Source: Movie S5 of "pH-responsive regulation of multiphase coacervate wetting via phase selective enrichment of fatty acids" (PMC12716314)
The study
The authors make synthetic, cell-free droplets from oppositely charged polymers, with an inner phase (PDDA/PAA) and an outer phase (DEAE/PAA). They add a fatty acid, linolenic acid (LA), and test how its concentration and the pH affect the contact between the two phases.

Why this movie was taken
It follows a small area of droplets with 2.5 mM LA, starting at pH 8.3, while 4 µL aliquots of carbonate buffer (pH 10) are added repeatedly next to the viewing area. Each addition raises pH locally; CO2 from the air then lowers it. Left: fluorescence, with Nile Red (red) marking LA in the outer phase and pyranine (green, a pH-sensitive dye) in the inner-phase droplets. Right: MATLAB-processed view of the same area, with outer phase in white and inner droplets coloured by the percentage of their area overlapping it (red = 100%; blue appears to be the low end, but the available text does not say so). Playback is 413 times real time ("413 X"). No clock or scale bar is visible in the frames supplied; times of additions are not given.

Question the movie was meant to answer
Does the arrangement of inner and outer phases change as the local pH changes, and if so, how and how repeatably?

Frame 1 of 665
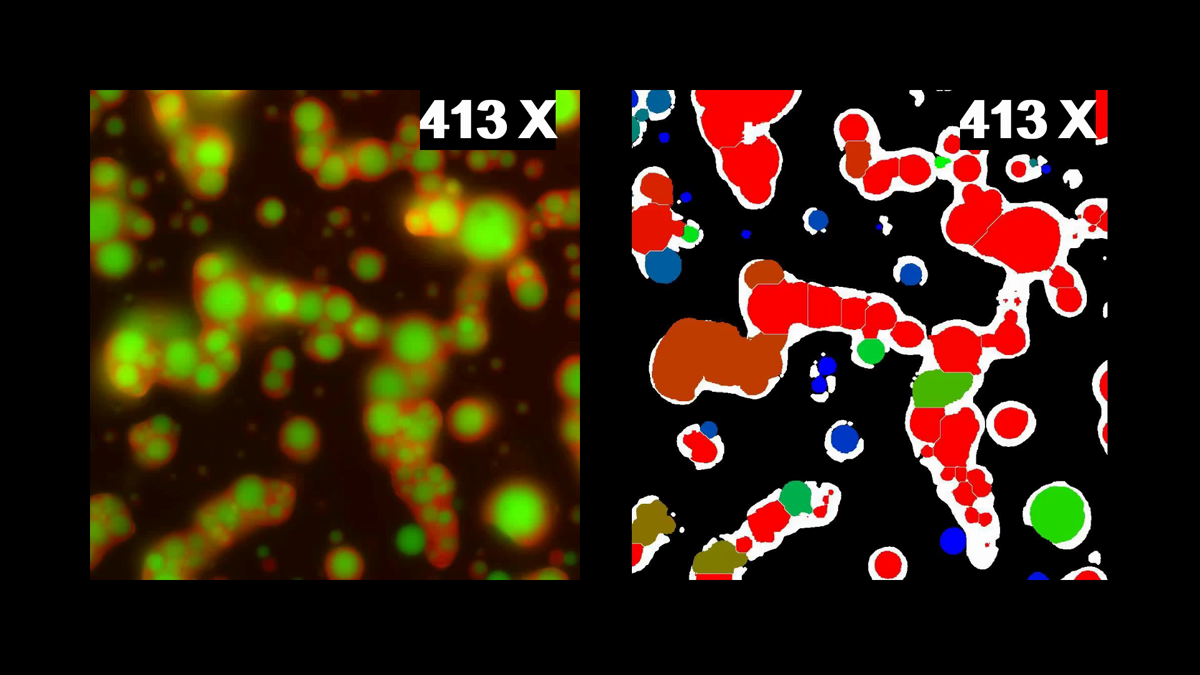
This is a cell-free system of two polymer-rich liquids that coexist in water without mixing: an inner PDDA/PAA phase, marked by pyranine, and an outer DEAE/PAA phase, whose linolenic acid is marked by Nile Red. Oppositely charged chains hold each phase together, and the balance of three interfacial tensions (inner–outer, inner–water, outer–water) sets whether the outer liquid engulfs, partly wets or releases the inner droplets. pH could shift that balance because linolenic acid, known from other work to ionise around this pH range, becomes more charged and surfactant-like as it deprotonates, while DEAE's weaker amines lose charge; PDDA's quaternary amines stay charged. The experiment asks whether carbonate pulses, followed by CO2 acidification, rearrange the phases reversibly.

At the start, nominally pH 8.3, the system is mostly engulfed. Outer phase envelops rows of round inner droplets in branching chains, and the overlap map scores most of these at or near full. Several small, isolated inner droplets score low, with only partial outer-phase caps, so wetting is already uneven. The chains have not rounded into spheres, probably because the packed droplets or a viscous outer phase slow relaxation. Out-of-focus glow and merged segments make individual overlap values approximate.

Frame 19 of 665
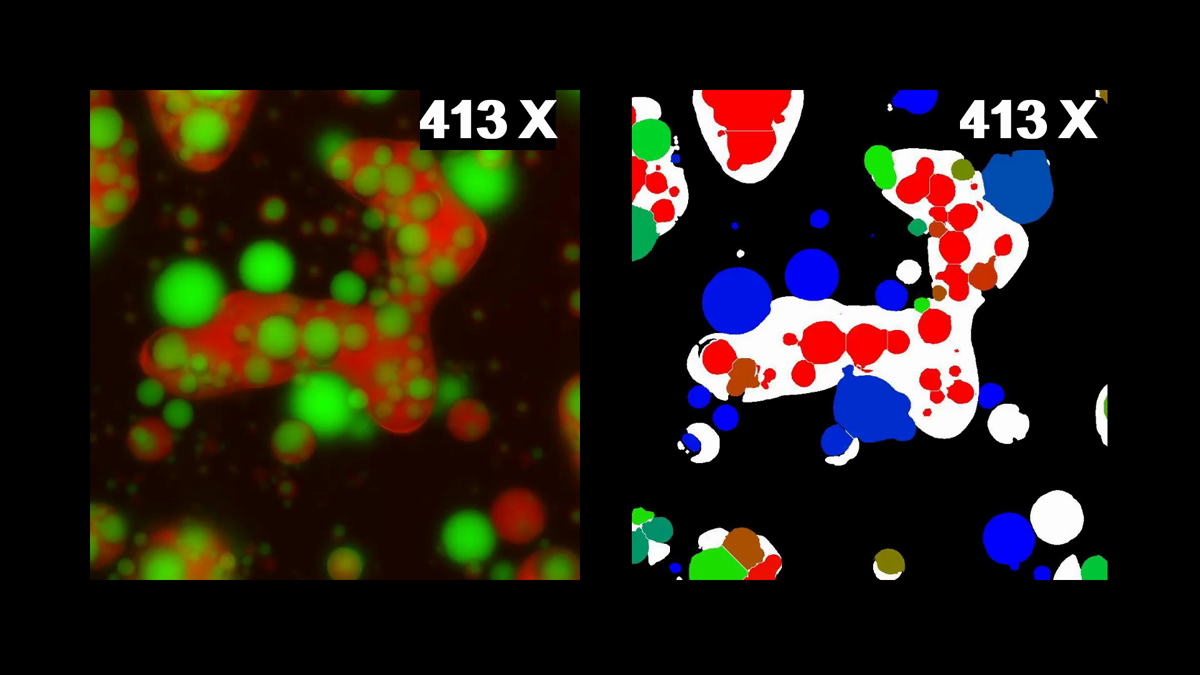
The system switches from engulfment toward release: the outer phase withdraws from the inner droplets and its interface with them shrinks. After a quiet start, the change is abrupt. The isolated engulfed droplet near the lower edge splits into separate inner and outer spheres, while inner droplets in the lower arm fuse into one elongated body. That body then emerges as a large sphere, and two more are expelled along the opposite flank. Expelled droplets score near zero.

This fits a first carbonate pulse, although its timing is unmarked. Deprotonated linolenic acid probably lowers the outer–water tension, so exposing both phases to water costs less than sharing an interface; weaker DEAE charge could also contribute. Many small inner droplets remain embedded, probably because they have not reached the surface or merged, so overlap lags behind the tensions.

The outer phase also pools into smoother, thicker lobes, so high viscosity alone probably did not hold the chains' earlier shape; packed inner droplets are the likelier constraint.

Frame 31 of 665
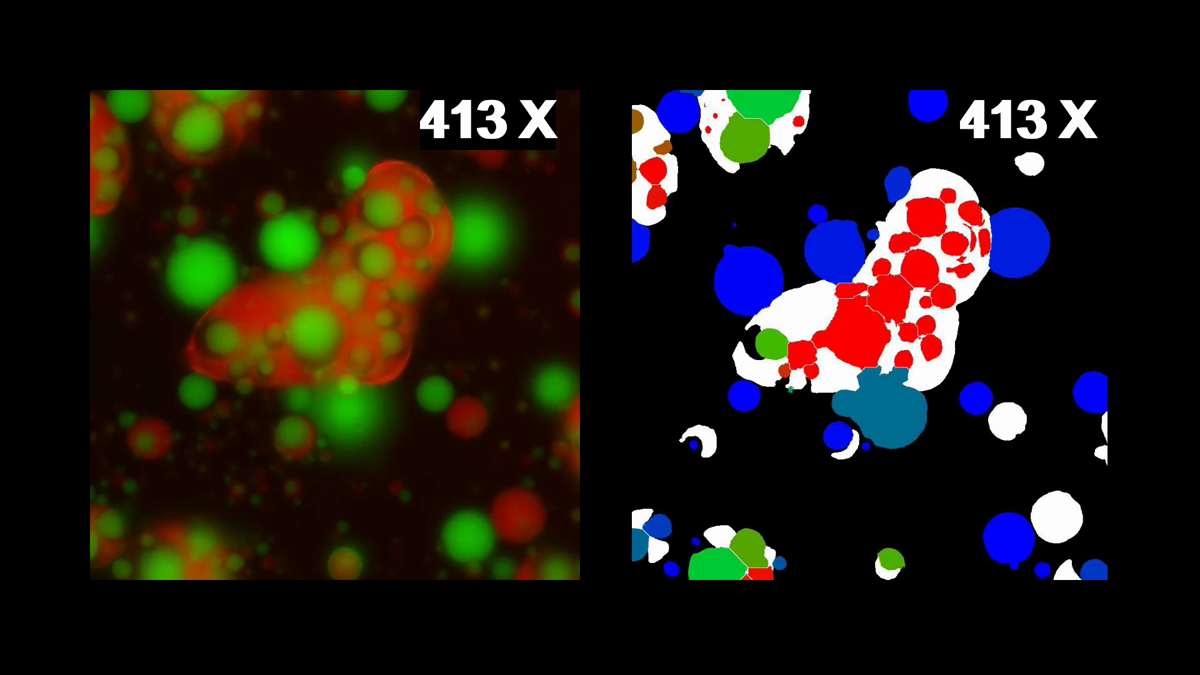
The system stays in its released state while the freed surfaces relax. The outer phase contracts from a bent, branched body into a compact, thick boomerang, drawing in its lower lobe and filling the bend. Surface tension probably drives this, now that fewer packed inner droplets hold the arms apart.

Both inner populations coarsen. Two neighbours inside the lower arm fuse into one larger droplet, and two expelled droplets on the flank later do the same. Like droplets merge, while inner and outer bodies touch without mixing, so the two phases remain immiscible.

Release continues modestly: an inner droplet in the neighbouring outer body above moves from full to partial overlap. The separated pair near the lower edge stays separate, and I see no clear re-engulfment, so local pH has probably not yet fallen far enough. Many inner droplets still score full overlap, though projection cannot distinguish embedded droplets from those lying above or below the outer phase.

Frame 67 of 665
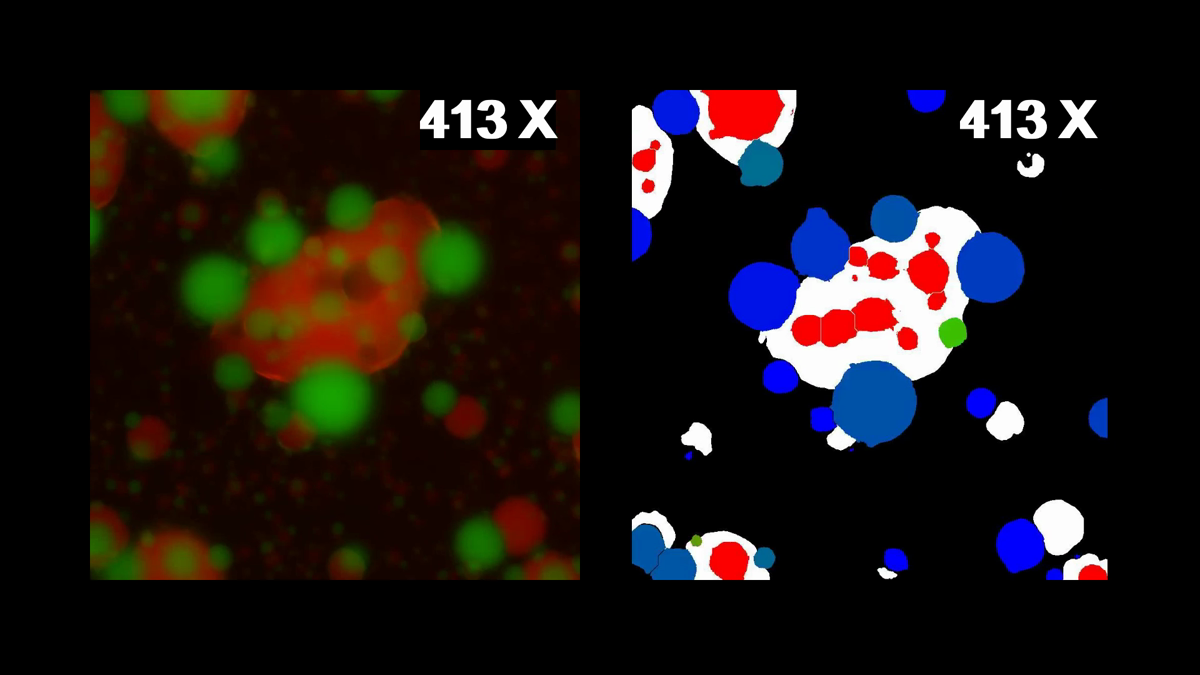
The system continues to release its inner phase, now largely by coalescence. The largest inner droplet embedded in the lower arm drifts to the outer-phase edge, joins the big expelled droplet waiting there, and the pair ends as one large sphere outside. The expelled droplet near the upper end also enlarges as neighbouring embedded droplets disappear, probably by the same route. In the body above, the partly overlapped droplet reported earlier moves out to low overlap.

Fewer embedded droplets remain, and the outer phase pulls its arms into a compact oval, supporting the idea that packed droplets had held it open. Expelled droplets mostly stay seated against it, suggesting partial wetting rather than complete separation.

Pyranine dims steadily until about frame 57 and then nearly levels off. Nile Red fades alongside it, so bleaching or optics could explain the loss as well as falling pH. Focus also shifts abruptly near frame 57, so some sudden overlap changes may be optical. I see no clear re-engulfment, so the arrangement still favours release.

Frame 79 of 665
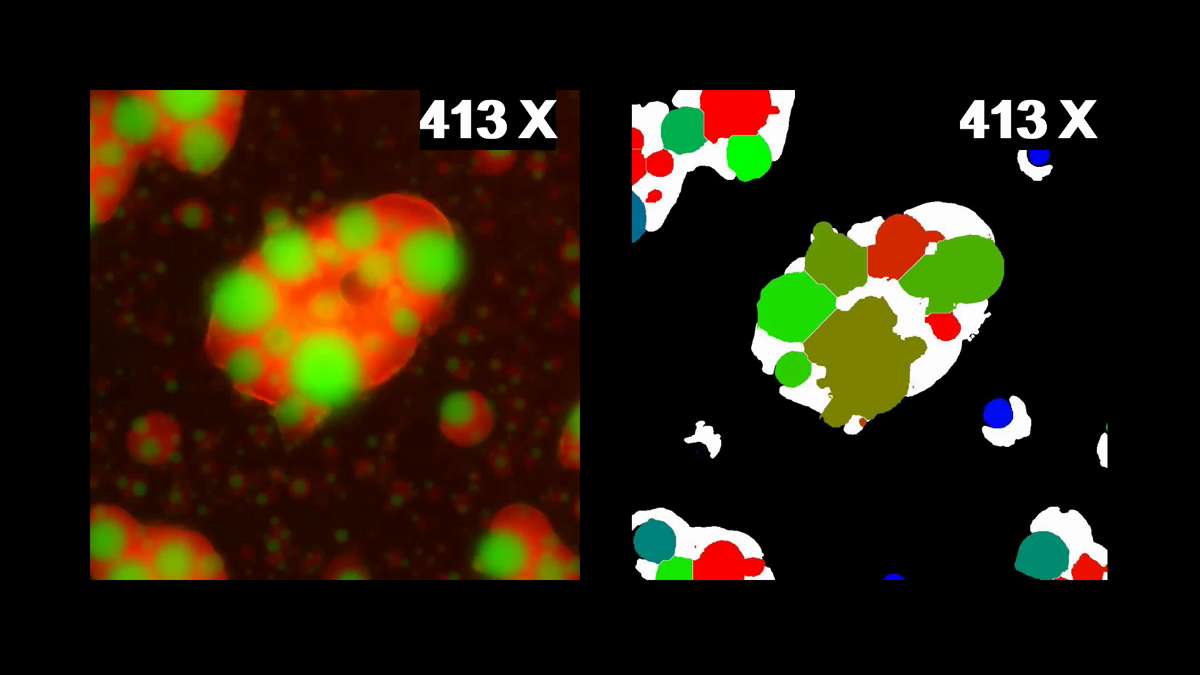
The system reverses course: the outer phase takes the released inner droplets back. Around the large central body, every expelled droplet is drawn inward while the outer liquid spreads outward between them, and overlap climbs from near zero to intermediate or higher values. Separated pairs, such as the one beside the central body, also close up, with the inner sphere sinking into its outer partner. Release came in bursts, but this return is gradual and nearly simultaneous across the field, as expected if a shared change in tensions drives it.

CO2 uptake is probably lowering pH, reprotonating linolenic acid and making the inner–outer interface favourable again. The dyes do not test this: pyranine and Nile Red first dim by the same fraction, about an eighth, then both double in one step in droplets and solution alike, which fits bleaching followed by an exposure change.

The droplets stay distinct, so the last map's large merged shapes are segmentation errors, not coalescence, and its final overlap jump is inflated. Engulfment remains partial.

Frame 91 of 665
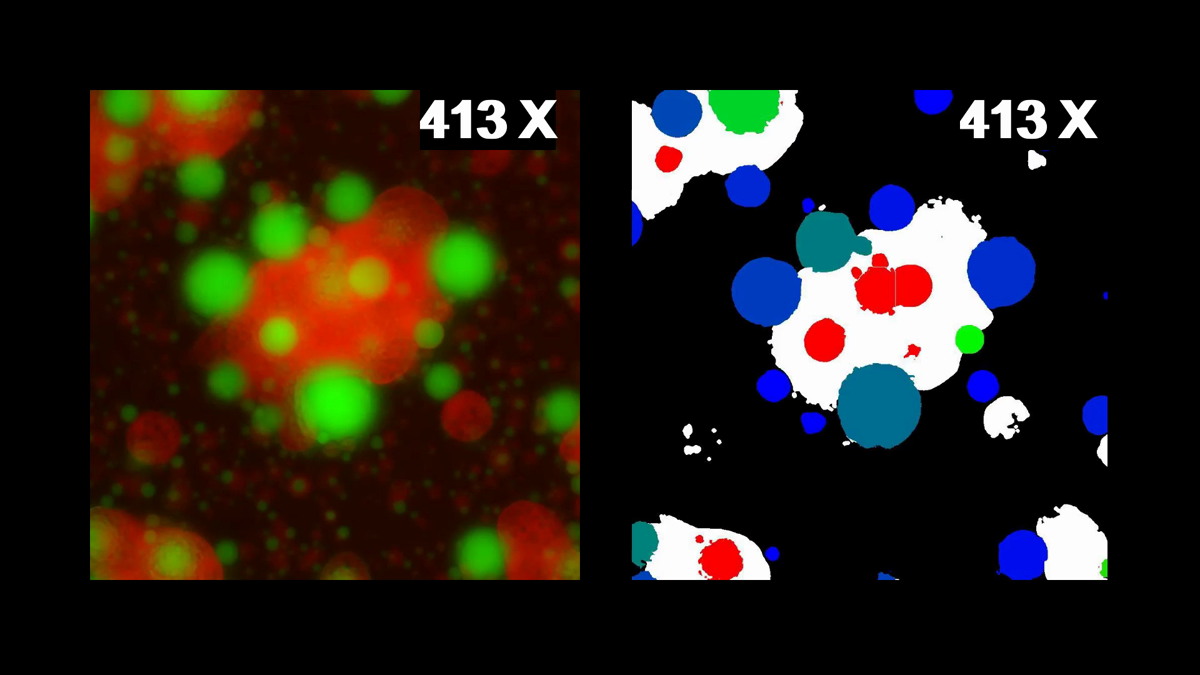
The system flips back to release, completing one cycle: the inner droplets held partway inside the outer phase are expelled again. Engulfment holds nearly steady at first. Then, in one abrupt step, the droplets ringing the central body move outward and their overlap falls to low values, drifting lower still afterwards. The pair beside that body also comes apart into an inner and an outer sphere. Focus softens at the same step, but it cannot explain these sideways movements.

The near-simultaneous switch across the field fits another carbonate pulse, probably deprotonating linolenic acid again and making the inner–outer interface costly. Pyranine gives no clear independent pH reading here, and Nile Red's dimming may be optical rather than fatty acid loss.

Most large droplets leave from their former positions without fusing, so the tension balance can reverse while their identities persist. Several inner droplets still score full overlap inside the central body, probably because they have not reached its surface.

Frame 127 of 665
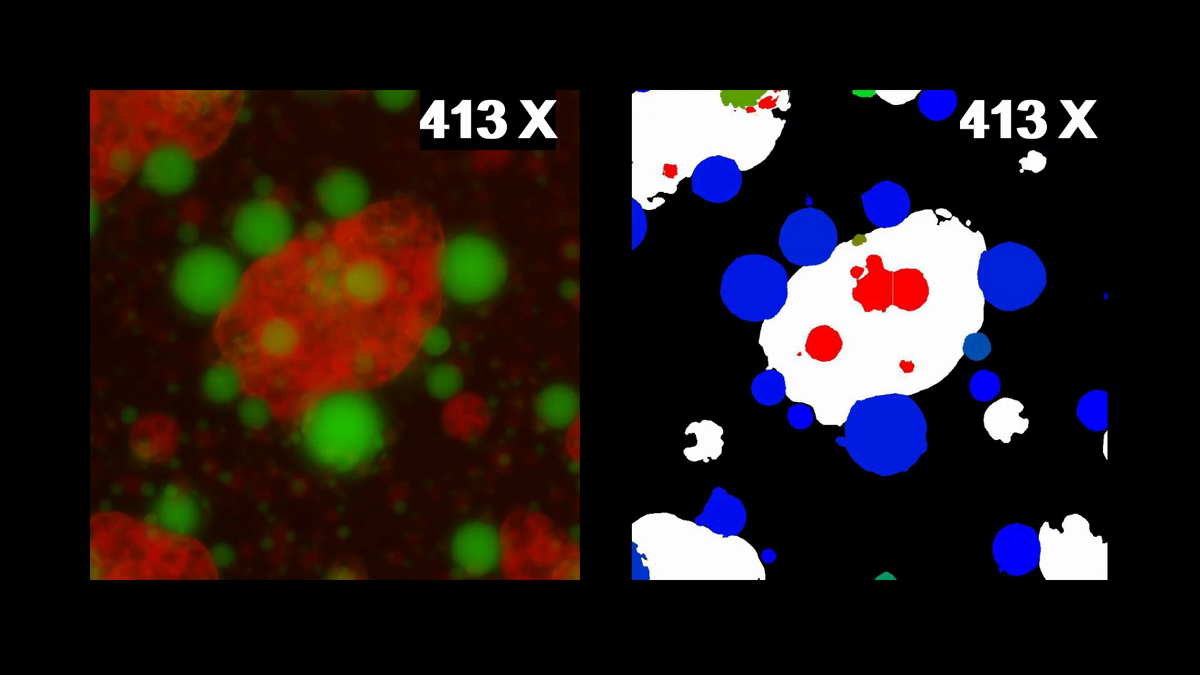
The system completes and holds its second release, as the remaining shared inner–outer interface shrinks. Around the central body, the ring of expelled inner droplets drifts outward to near-zero overlap, and a small droplet at its flank slides from intermediate to low. In the body near the lower edge, a fully overlapped droplet leaves midway through the interval, well after the main switch. Tensions therefore probably changed everywhere at once, while each droplet's escape waited on its route to the surface.

The central outer body smooths into an oval and its Nile Red signal turns mottled, as it does in neighbouring bodies. This could reflect small water- or inner-phase-filled pockets or uneven linolenic acid, though sharper focus may simply reveal existing texture.

Pyranine dims steadily, as it did before re-engulfment. Renewed CO2 acidification could explain this, but so could bleaching or focus, and I see no re-engulfment yet. The central body's fully overlapped droplets barely move, so some may lie above or below it rather than inside.

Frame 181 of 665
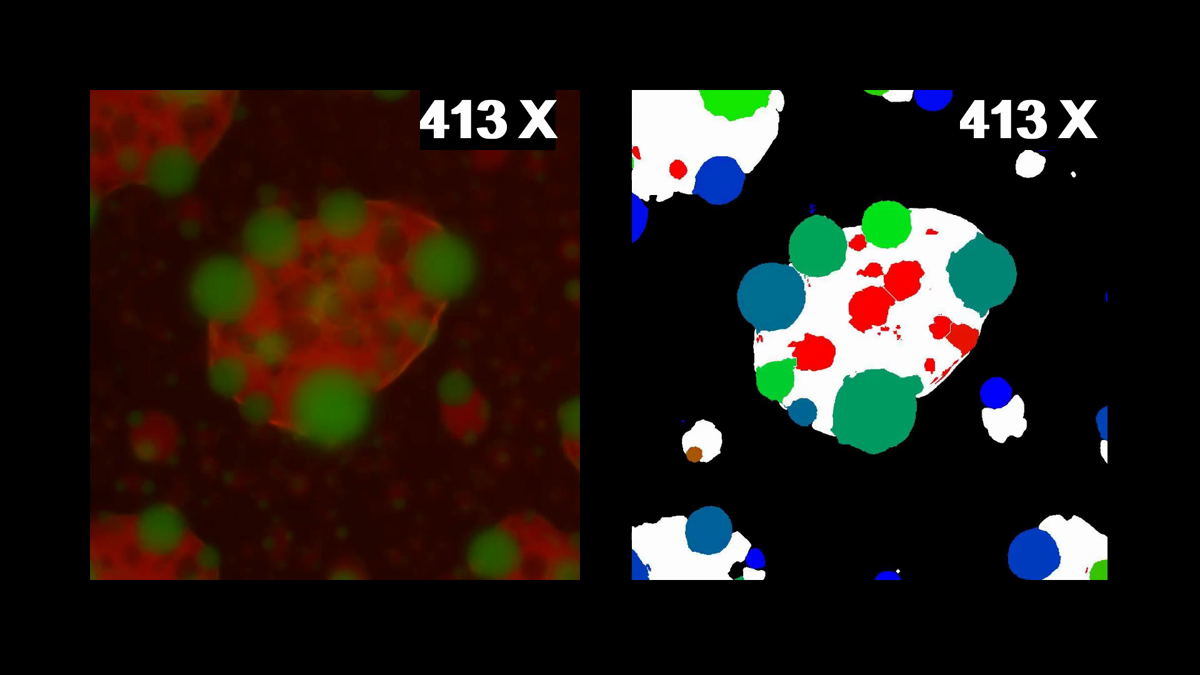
The system begins its second re-engulfment, after a long released plateau. Expelled inner droplets keep low overlap for most of the interval. A small droplet on the central body's flank then sinks in first, and soon the rest of the ring follows to mostly intermediate values as outer phase spreads between them. Nearby, a separate inner droplet rejoins a small outer sphere. The delay followed by a rapid change suggests a threshold: CO2 probably lowers pH smoothly, but the droplets move only once reprotonating linolenic acid tips the tension balance. Engulfment is still partial, and bodies elsewhere lag.

Pyranine loses about two fifths of its brightness, but it fades steadily, without a clear break when the droplets start to move, and Nile Red fades too. Bleaching therefore explains the loss at least as well as acidification.

The outer phase's mottling coarsens into distinct, round, dark pockets in several bodies. This makes focus alone an unlikely explanation; they are probably trapped dilute solution that merges or grows, though their contents are unmarked.

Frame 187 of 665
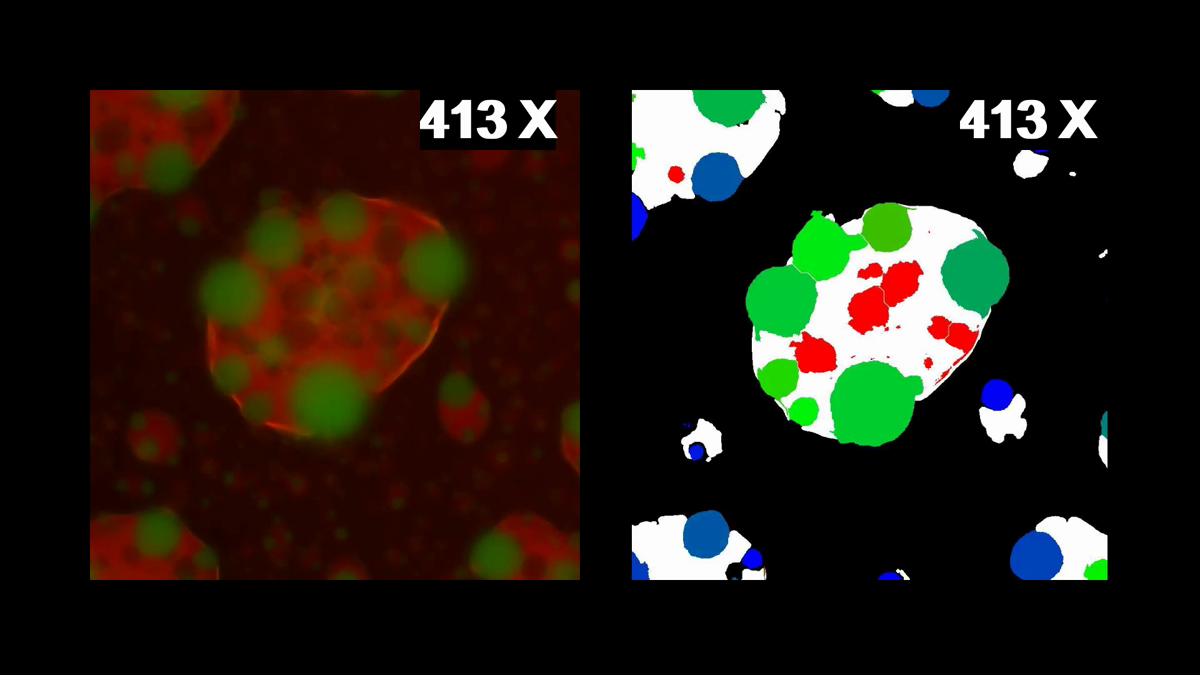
The system's second re-engulfment deepens, as the outer phase draws the ring of inner droplets further into the central body. Every large ring droplet shifts inward and gains overlap, while outer liquid fills the clefts between neighbours and the body's outline becomes rounder. The left-flank droplet and a small lower one rise most, from low to intermediate overlap, whereas the right-flank droplet lags. This uneven pace probably reflects local viscous resistance or contact geometry under a shared change in tensions, consistent with continuing acidification, though pyranine gives no clear new pH reading.

The isolated pair beside the central body also closes into a more continuous oval, although the map still scores it low because it misses part of the dim outer phase. The lower-left pair's sudden overlap drop is likewise probably segmentation, since its inner droplet stays put. Fully overlapped droplets and dark pockets persist. Nile Red sharpens at the body's rim, possibly showing linolenic acid enrichment there, but focus could do the same.

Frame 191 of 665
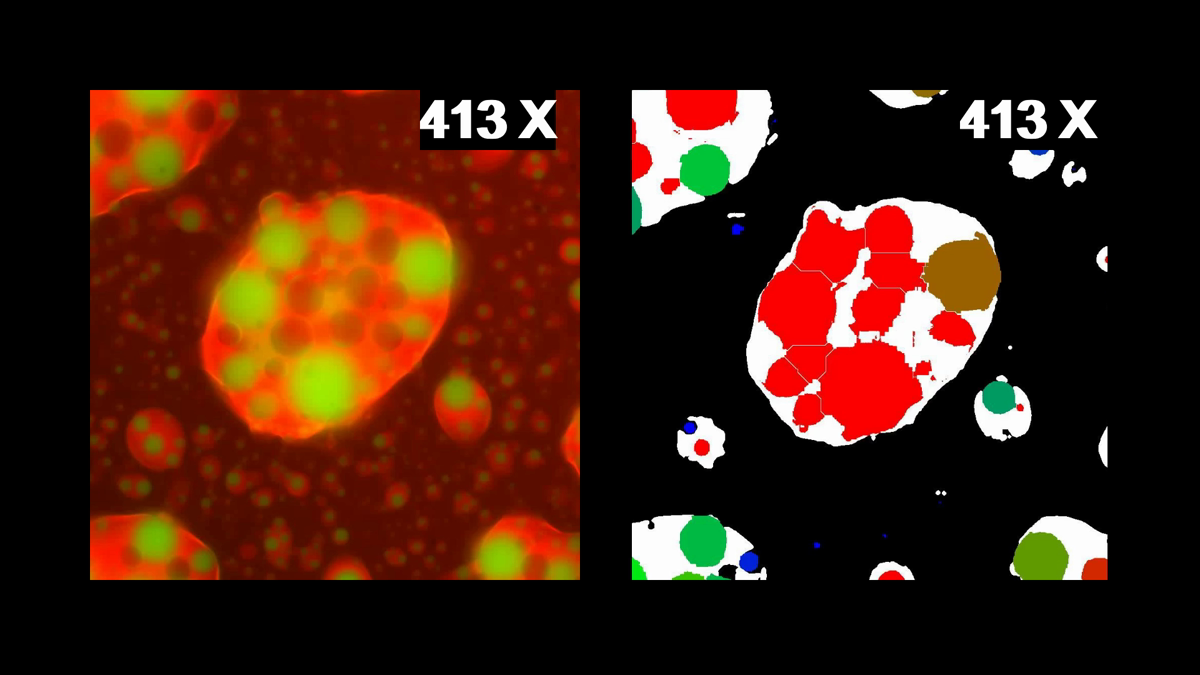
The system carries its second re-engulfment further, drawing most of the ring of inner droplets into the outer phase. The large left-flank, upper-left and lower inner droplets move inward while the outer liquid advances around them, giving the central body a nearly continuous rim; a small upper-left droplet gains its own thin coat. The right-flank droplet still reaches the edge, so engulfment remains incomplete. This fits continued CO2 acidification, with reprotonating linolenic acid probably making the inner–outer interface cheaper again.

The whole shift arrives in one step together with a two- to threefold brightening of both dyes and of the surrounding solution, much as late in the first cycle. That points to an exposure change, perhaps with a recording gap, so neither the dye signals nor the apparent speed can be read as pH. The map's jump to full overlap is inflated: it joins droplets that remain distinct and includes diffuse pyranine glow between the dark pockets. Those pockets persist as sharp circles poor in both dyes, supporting trapped dilute solution.

